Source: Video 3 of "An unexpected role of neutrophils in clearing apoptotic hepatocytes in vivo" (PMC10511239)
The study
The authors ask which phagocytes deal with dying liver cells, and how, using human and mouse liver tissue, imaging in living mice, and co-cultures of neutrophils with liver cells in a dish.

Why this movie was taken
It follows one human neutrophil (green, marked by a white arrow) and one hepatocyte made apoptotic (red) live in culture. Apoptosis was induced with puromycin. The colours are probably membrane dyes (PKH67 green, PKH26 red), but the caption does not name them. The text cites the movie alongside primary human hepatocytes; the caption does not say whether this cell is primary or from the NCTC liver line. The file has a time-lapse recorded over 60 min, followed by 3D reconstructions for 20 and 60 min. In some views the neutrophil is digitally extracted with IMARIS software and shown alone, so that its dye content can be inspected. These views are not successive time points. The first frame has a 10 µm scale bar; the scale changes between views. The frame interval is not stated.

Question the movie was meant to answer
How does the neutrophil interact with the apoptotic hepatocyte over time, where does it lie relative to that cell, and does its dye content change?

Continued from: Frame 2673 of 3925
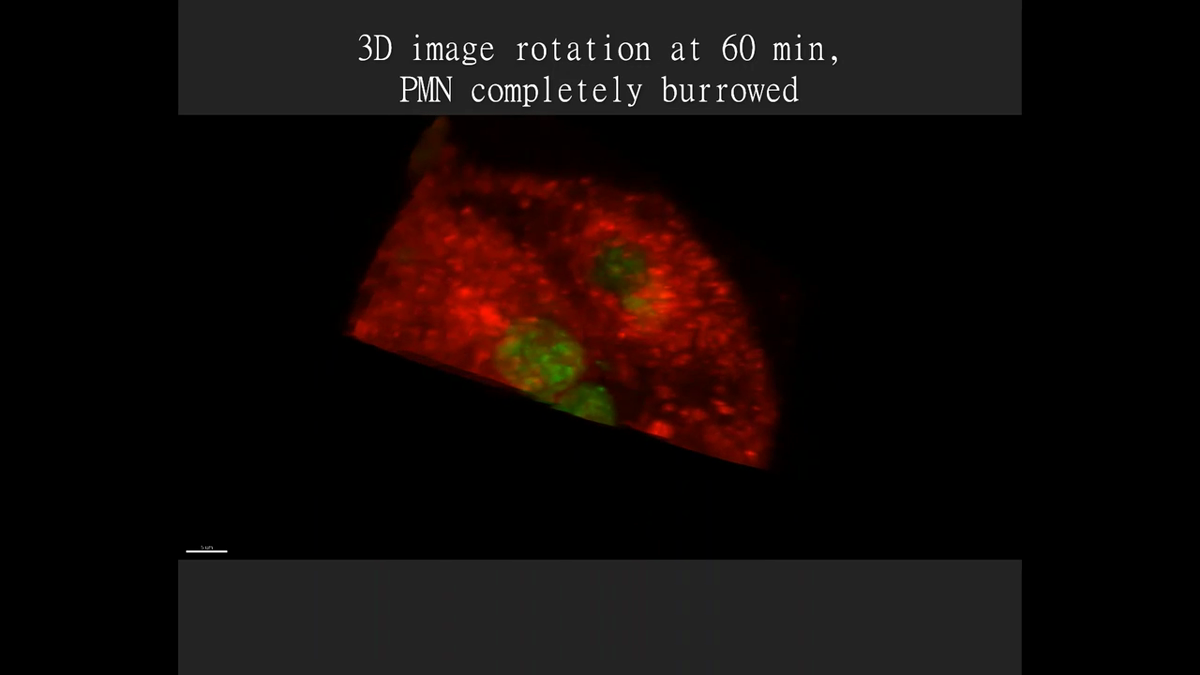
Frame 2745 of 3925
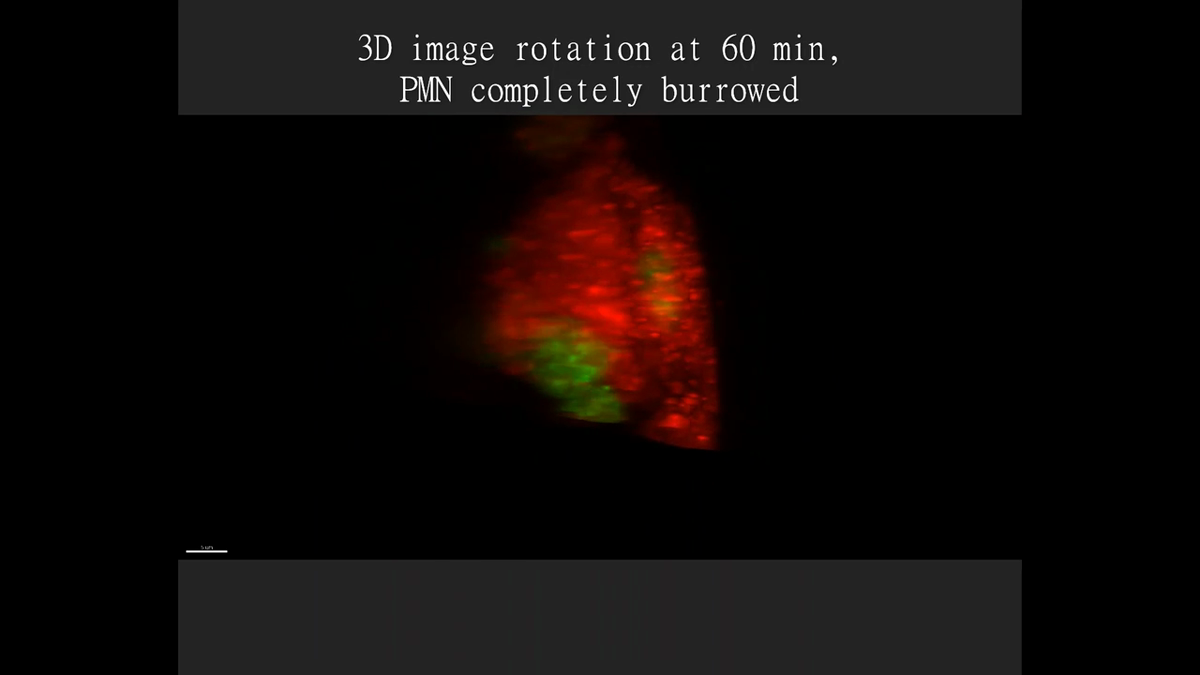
At 60 min the inner neutrophil remains embedded near one face of the hepatocyte, while its two neighbours stay at the margin. The reconstruction is only turning towards edge-on, so the inner cell's narrowing is not squeezing. Hepatocyte dye now borders it on both sides, including between it and the nearby face. This supports a thin cover better than the last view did, but neighbouring puncta could project there, and dye smeared along the depth axis could fill an opening.

The dark cleft persists between the layer holding the inner neutrophil and the bulk of the hepatocyte signal. The cell may therefore occupy one lobe, or a separate cell, rather than the centre of a single corpse. Its mixed spot stays with it, although its dim main part also becomes more mixed as it turns. That again points to overlap, so uptake remains unproven.

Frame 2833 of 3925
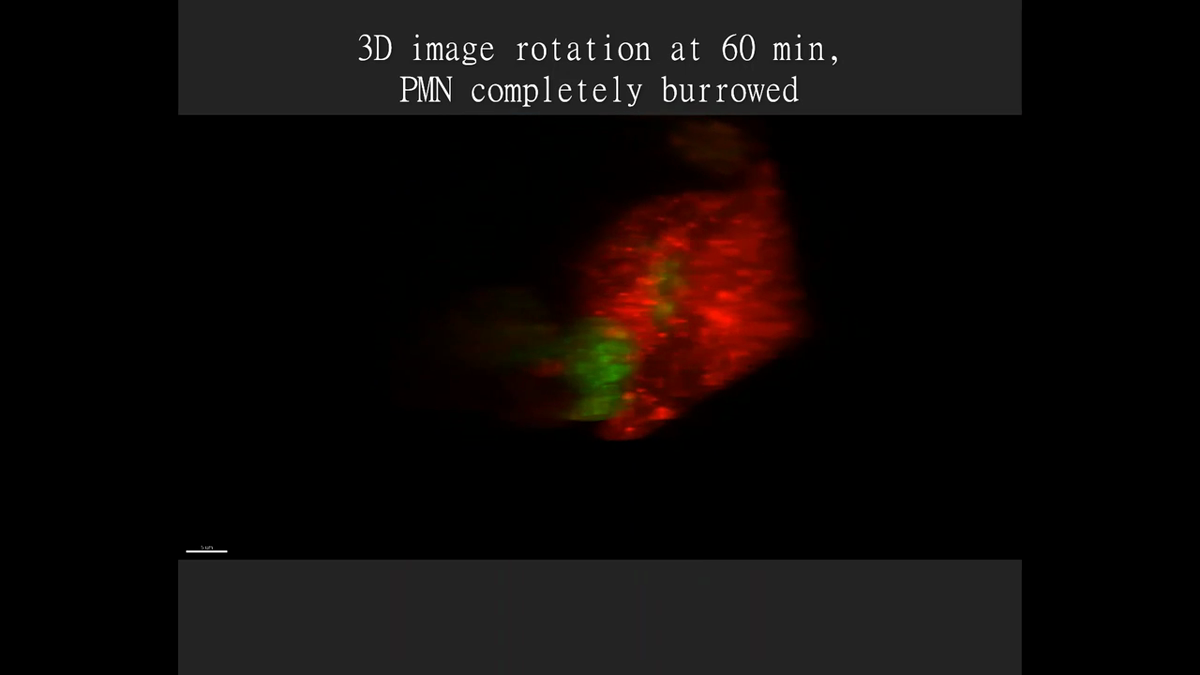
At 60 min the inner neutrophil stays embedded in the hepatocyte as the view passes through edge-on, while its two neighbours sit outside, so they differ in real depth as well as in overlap. Only the viewpoint moves. Edge-on, the inner cell lies close to the flat face with a thin band of hepatocyte dye beyond it, and from the far side hepatocyte signal borders it on both flanks. The marginal neutrophils keep mainly their own dye and project from the hepatocyte's opposite side, touching it without obvious entry.

The layer I described beyond the dark cleft collapses toward the flat face edge-on, and the cleft disappears. It was therefore probably that face seen obliquely, which weakens my suggestion of a separate lobe or cell. A shallow fold remains possible.

The inner cell's dim part and smaller spot stay together, and both look mixed edge-on, where most hepatocyte material overlaps them. This still gives no evidence of uptake, and depth blur leaves closure of the thin side unproven.

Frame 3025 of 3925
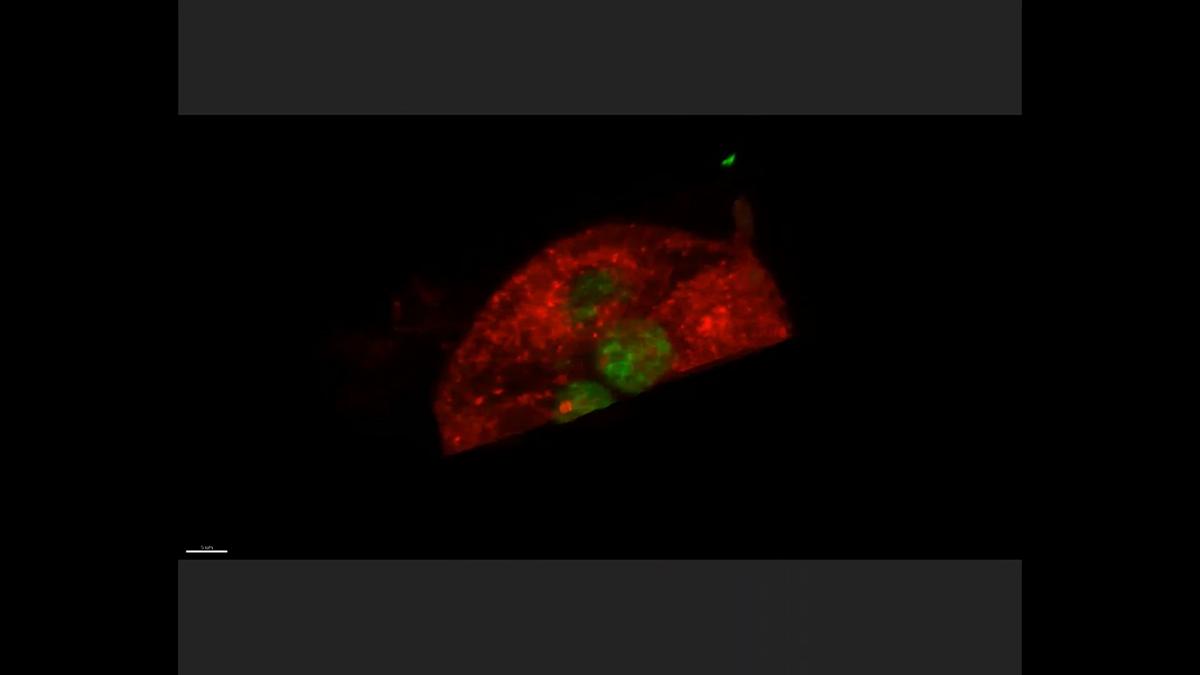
At 60 min the inner neutrophil still appears lodged inside the hepatocyte, now seen close to face-on. The rotation has only completed its return from edge-on, so no cell has moved. Hepatocyte dye rims the inner cell, and its dim main part and smaller spot now look like two patches of one neutrophil. It looks smaller and dimmer than the whole neutrophil at the margin, which could reflect compression, dye loss or partial cover.

The marginal neutrophils lay outside edge-on but now seem set into the hepatocyte, so a face-on view alone would overstate burrowing. The bright spot of hepatocyte dye slides from beside the cut-off neutrophil to within its outline as the view turns. That parallax again suggests a different depth, not an ingested fragment.

The dark cleft is clear again in this view, so I dismissed it too readily as an oblique face. A faint outer rim continues past it, favouring a fold or dye-poor region within one hepatocyte, though two abutting cells remain possible.

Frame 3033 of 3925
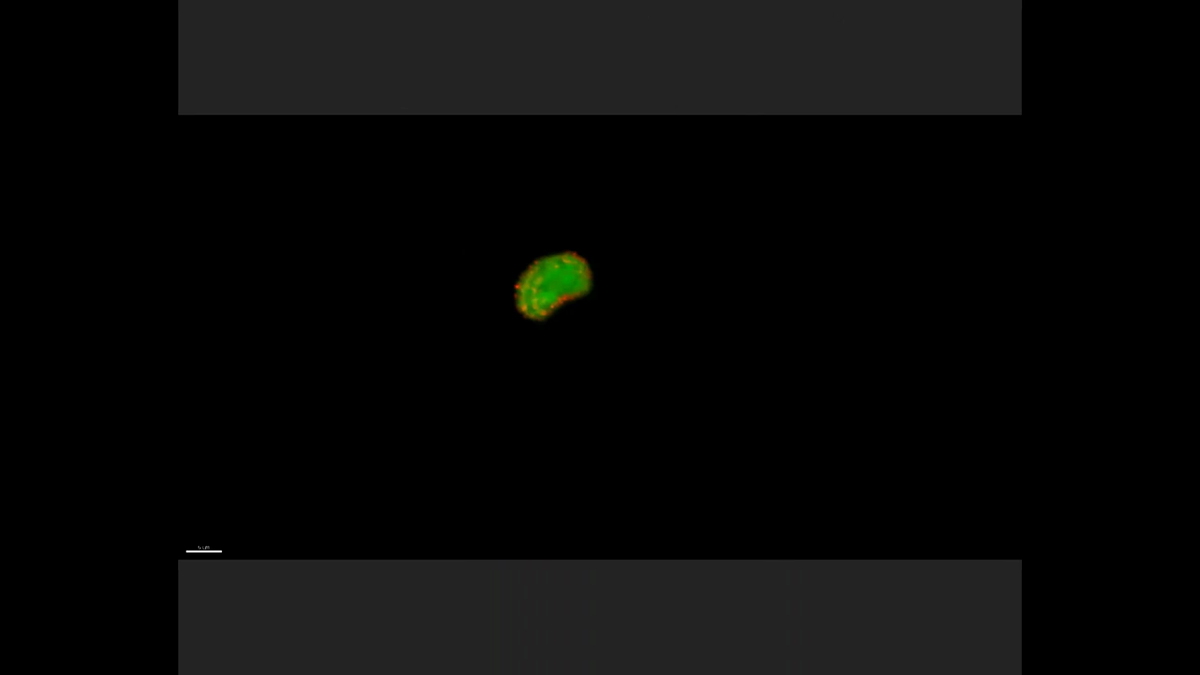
At 60 min the cut-out of the inner neutrophil carries hepatocyte dye, mostly at its edge rather than in its core. The authors have cut this cell out of the reconstruction, so its neighbours have not left. Its bean shape and tilt match the inner cell before extraction, which supports their being one cell. Small spots of hepatocyte dye line its outline, densest along the indented side, and form parallel arcs across one end, while the centre shows mainly its own dye. The extracted cell at 20 min had no such spots, so membrane nibbling (trogocytosis), dye transfer or early uptake during burrowing would fit. Human neutrophils are known to take up membrane dye from cells they touch within 1–2 h (PMC4892539).

A rim is also what tightly apposed hepatocyte membrane would give if the cut-out included it. The cut-out is about 11 by 7 µm, nearly twice the area the inner cell's own dye covered before extraction, so it probably does reach into the surrounding hepatocyte. No large engulfed fragment is evident.

The cell also looks about three times brighter than before extraction, unlike at 20 min, when brightness did not jump. Removing hepatocyte cover or raising the display would each do this, so it does not argue against dye loss, and the two cut-outs may not be directly comparable.

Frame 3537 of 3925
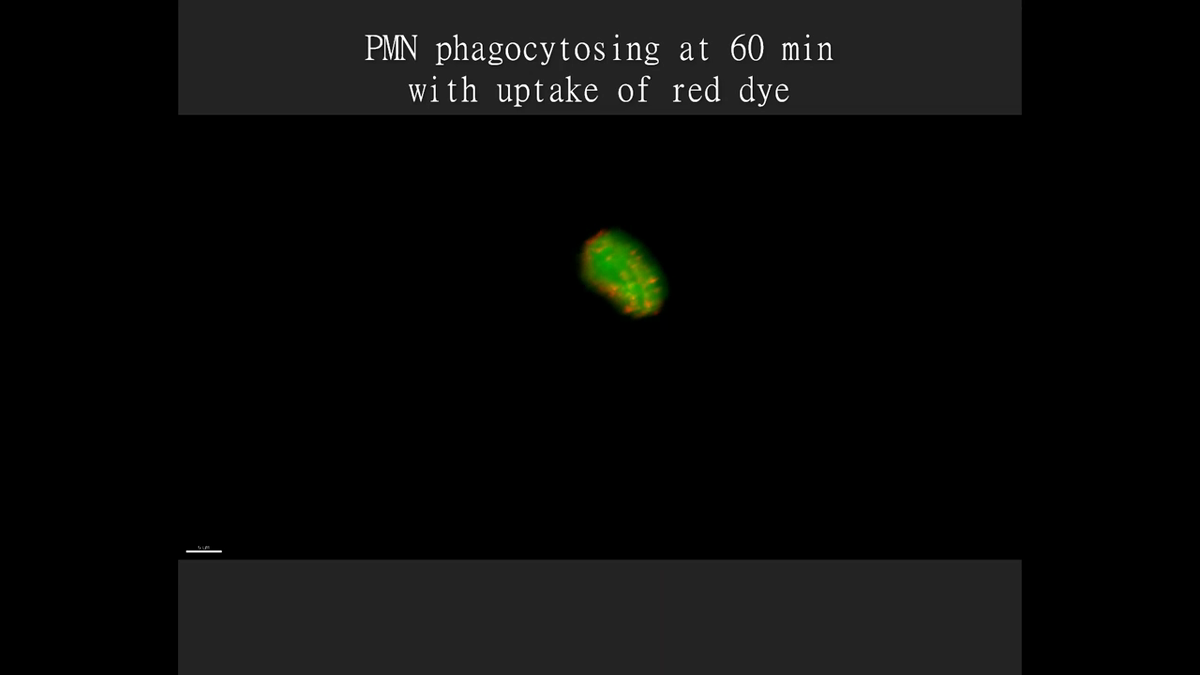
By 60 min the inner neutrophil may carry hepatocyte material at its periphery, and the authors' label, "phagocytosing... with uptake of red dye", confirms the time point I inferred. The cut-out cell is only being turned, so its changing outline is not movement. Small hepatocyte-dye spots show from every side, unlike at 20 min, which would place transfer after entry if both cut-outs were made alike. Bites of membrane (trogocytosis) or small early phagosomes would give such specks; no large engulfed fragment is visible.

The distribution leaves "uptake" much less secure than the label. The hepatocyte dye forms a hollow sleeve: face-on from either side, spots follow the outline and indentation around a nearly empty centre; edge-on, they form several parallel rows, with few at the two depth ends. Vesicles carried inward should also populate the interior. A sleeve of stacked outlines is what hepatocyte membrane caught along slice-by-slice cut edges would give, as the stepped edge-on outline suggests. The indentation persists from both faces and the neutrophil already had it, in its own dye, late in the time-lapse, so it is a real feature of the cell, probably where hepatocyte material presses against it.

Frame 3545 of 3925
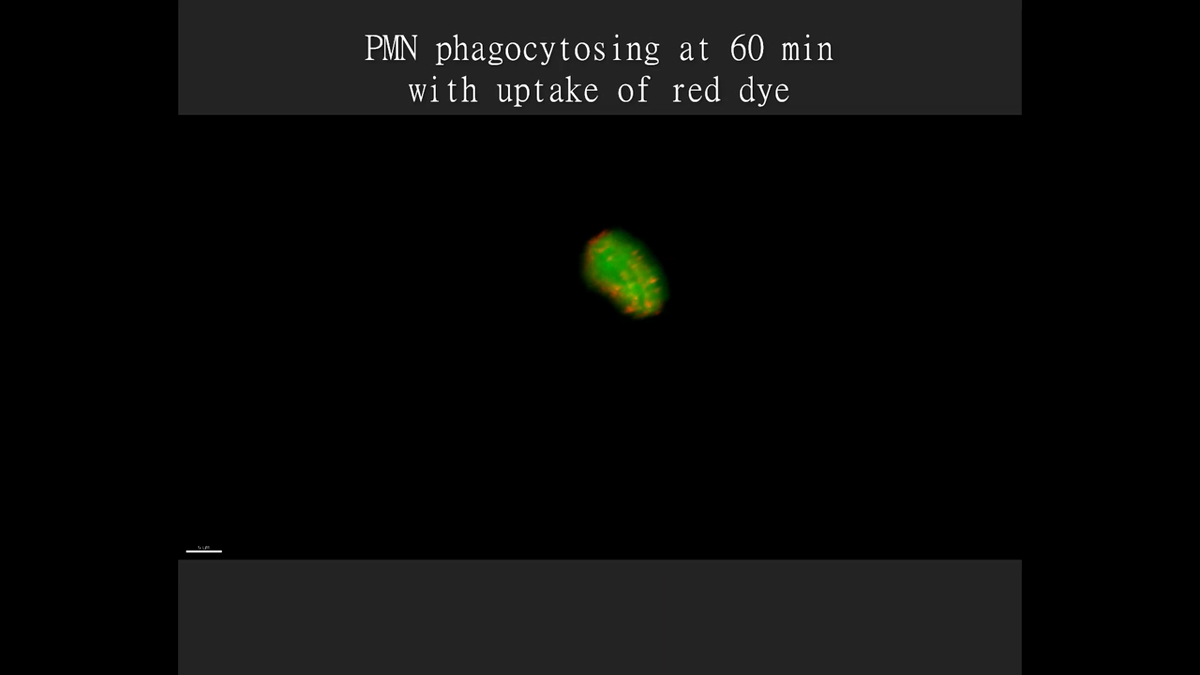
The inner neutrophil does not visibly change here: the same 60 min cut-out is only turned by a few degrees, and its slight narrowing along one side comes from that rotation. The specks of hepatocyte dye keep their places relative to the cell and to one another as it turns, so they are stable features of this volume rather than flicker.

They remain unevenly spread, crowding the indented side and one end, while much of the broader half shows mainly the neutrophil's own dye. Local bites at sites of close contact (trogocytosis) would probably give such clustering, but so would hepatocyte membrane left on the cut surface. Too small a turn to reveal depth, this adds nothing to decide whether the material is inside the neutrophil or on it; a slice through the cell would.

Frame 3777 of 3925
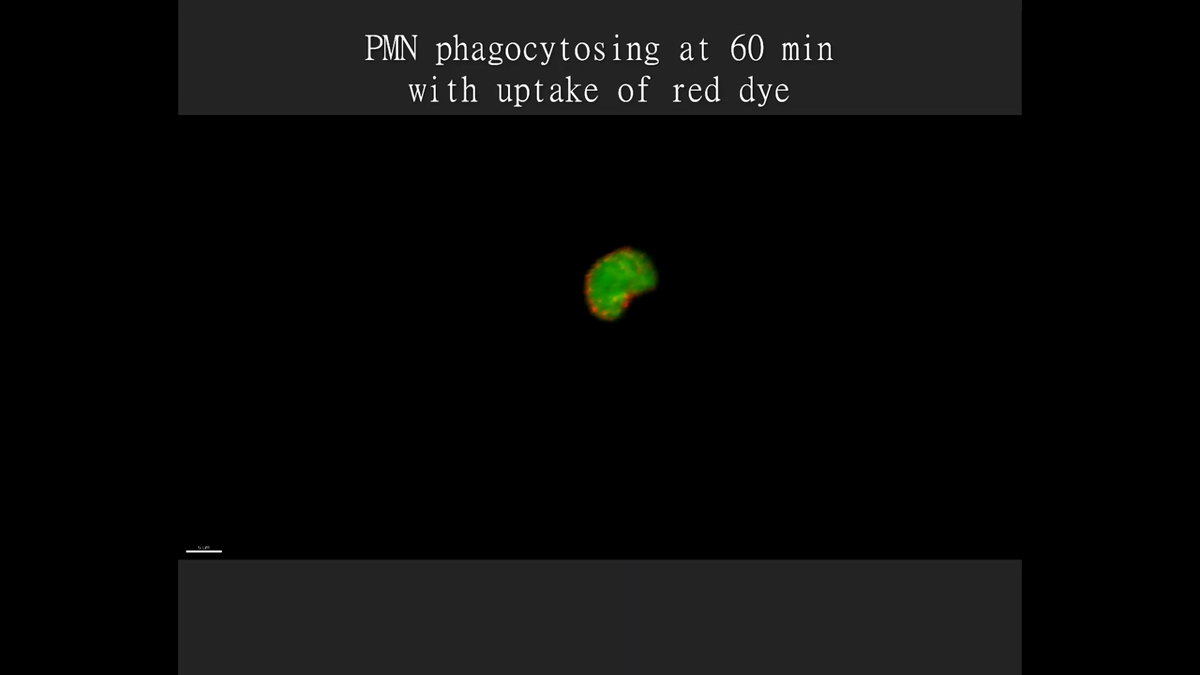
The inner neutrophil carries most of its hepatocyte dye in a peripheral belt, with little in its core. The same 60 min cut-out is turned through edge-on to nearly face-on, so the cell has not curled into its bean shape. This larger turn supplies the depth test the last one lacked: specks that crossed the middle edge-on move to the outline as the broad face comes round, as expected of material on or just beneath the side surface. Dye now lines much of the convex rim as well as the indentation, so the clustering I described at one end came partly from the viewpoint.

A few mixed specks near the indentation could lie deeper, perhaps as small vesicles. The depth ends stay almost free of hepatocyte dye, whereas scattered phagosomes would probably populate the interior too. Trogocytosis at the sides remains possible, but hepatocyte membrane retained along the cut-out's edge fits this belt at least as well, leaving true uptake unproven.

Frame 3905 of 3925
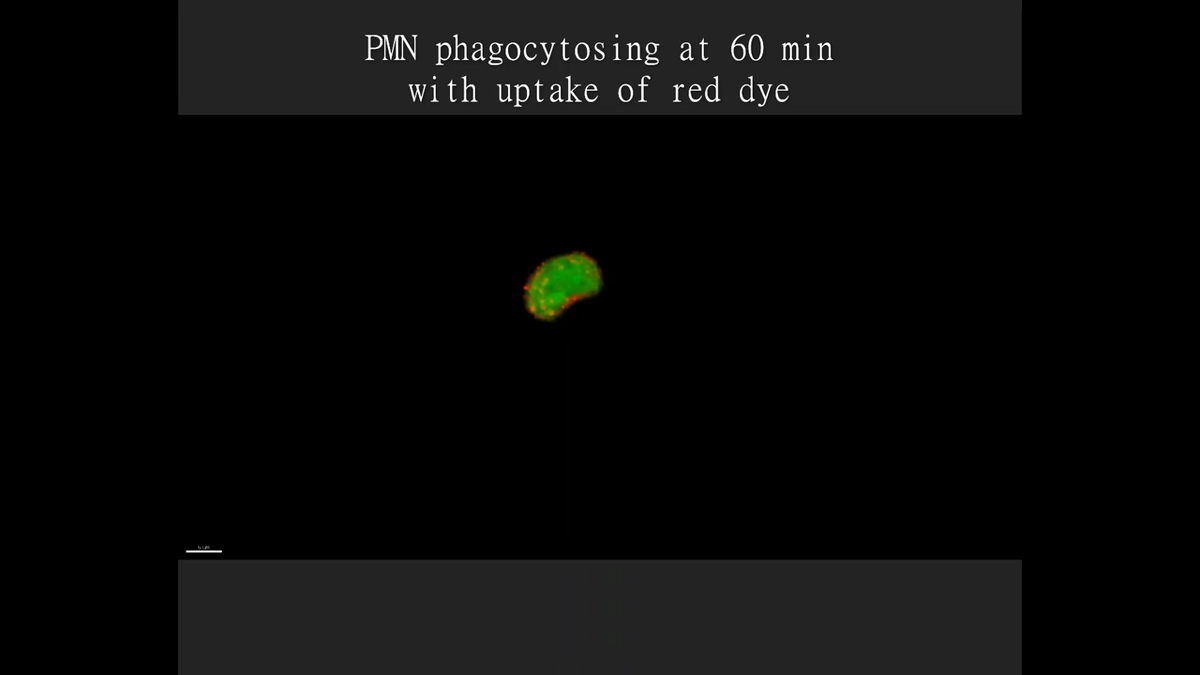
The inner neutrophil itself does not change: the same 60 min cut-out turns a little further toward face-on, so its slightly longer bean shape comes from the viewpoint. The turn separates the hepatocyte dye at the convex end into an outer line of specks and further rows just inside it, running parallel to the outline, while the core keeps mainly the neutrophil's own dye. Parallel rows that repeat the outline are what a side-surface belt of stacked slices seen obliquely would give, each row at a different depth. Small vesicles would have to line up in the same way to mimic this.

One speck also comes to sit slightly proud of the outline, so at least some hepatocyte material probably lies on the surface. The movie therefore ends with good evidence that the neutrophil becomes embedded in the apoptotic hepatocyte. Hepatocyte dye is present in the 60 min cut-out and absent from the 20 min one, but much of this difference could come from how the two were cut and displayed. Internalisation remains unproven: optical sections through the cell, or a marker of closed phagosomes, would test it.

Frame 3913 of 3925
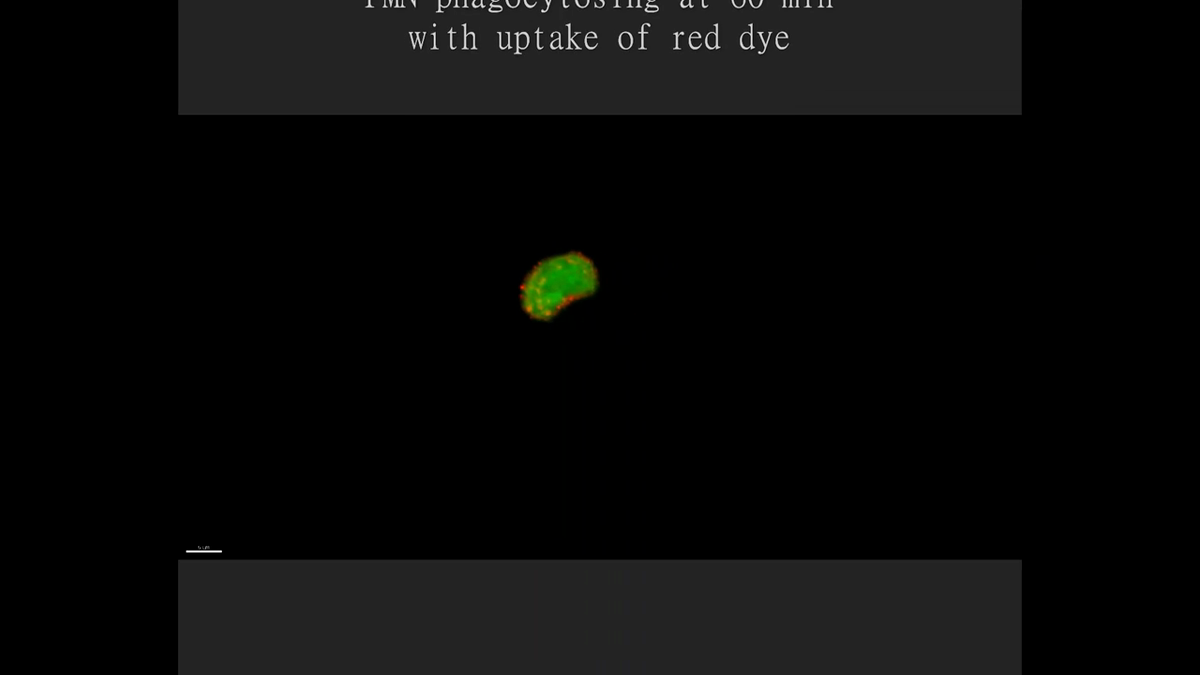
The inner neutrophil shows no visible biological change: this is still the 60 min cut-out, and its slight sideways shift comes from the view, not from crawling. The hepatocyte-dye specks keep their arrangement, with the outer line, the second row inside it and the crowded indentation all in place around a core that carries mainly the neutrophil's own dye.

The speck standing slightly proud of the convex end also persists, so it is not flicker. Hepatocyte dye beyond the edge of the neutrophil's own dye suggests that the cut-out extends a little past the cell, which would let it include hepatocyte membrane pressed against it. That modestly favours surface material for the outer line, although blur could also make a speck protrude. The inner row could still include small vesicles, so true uptake remains unproven.

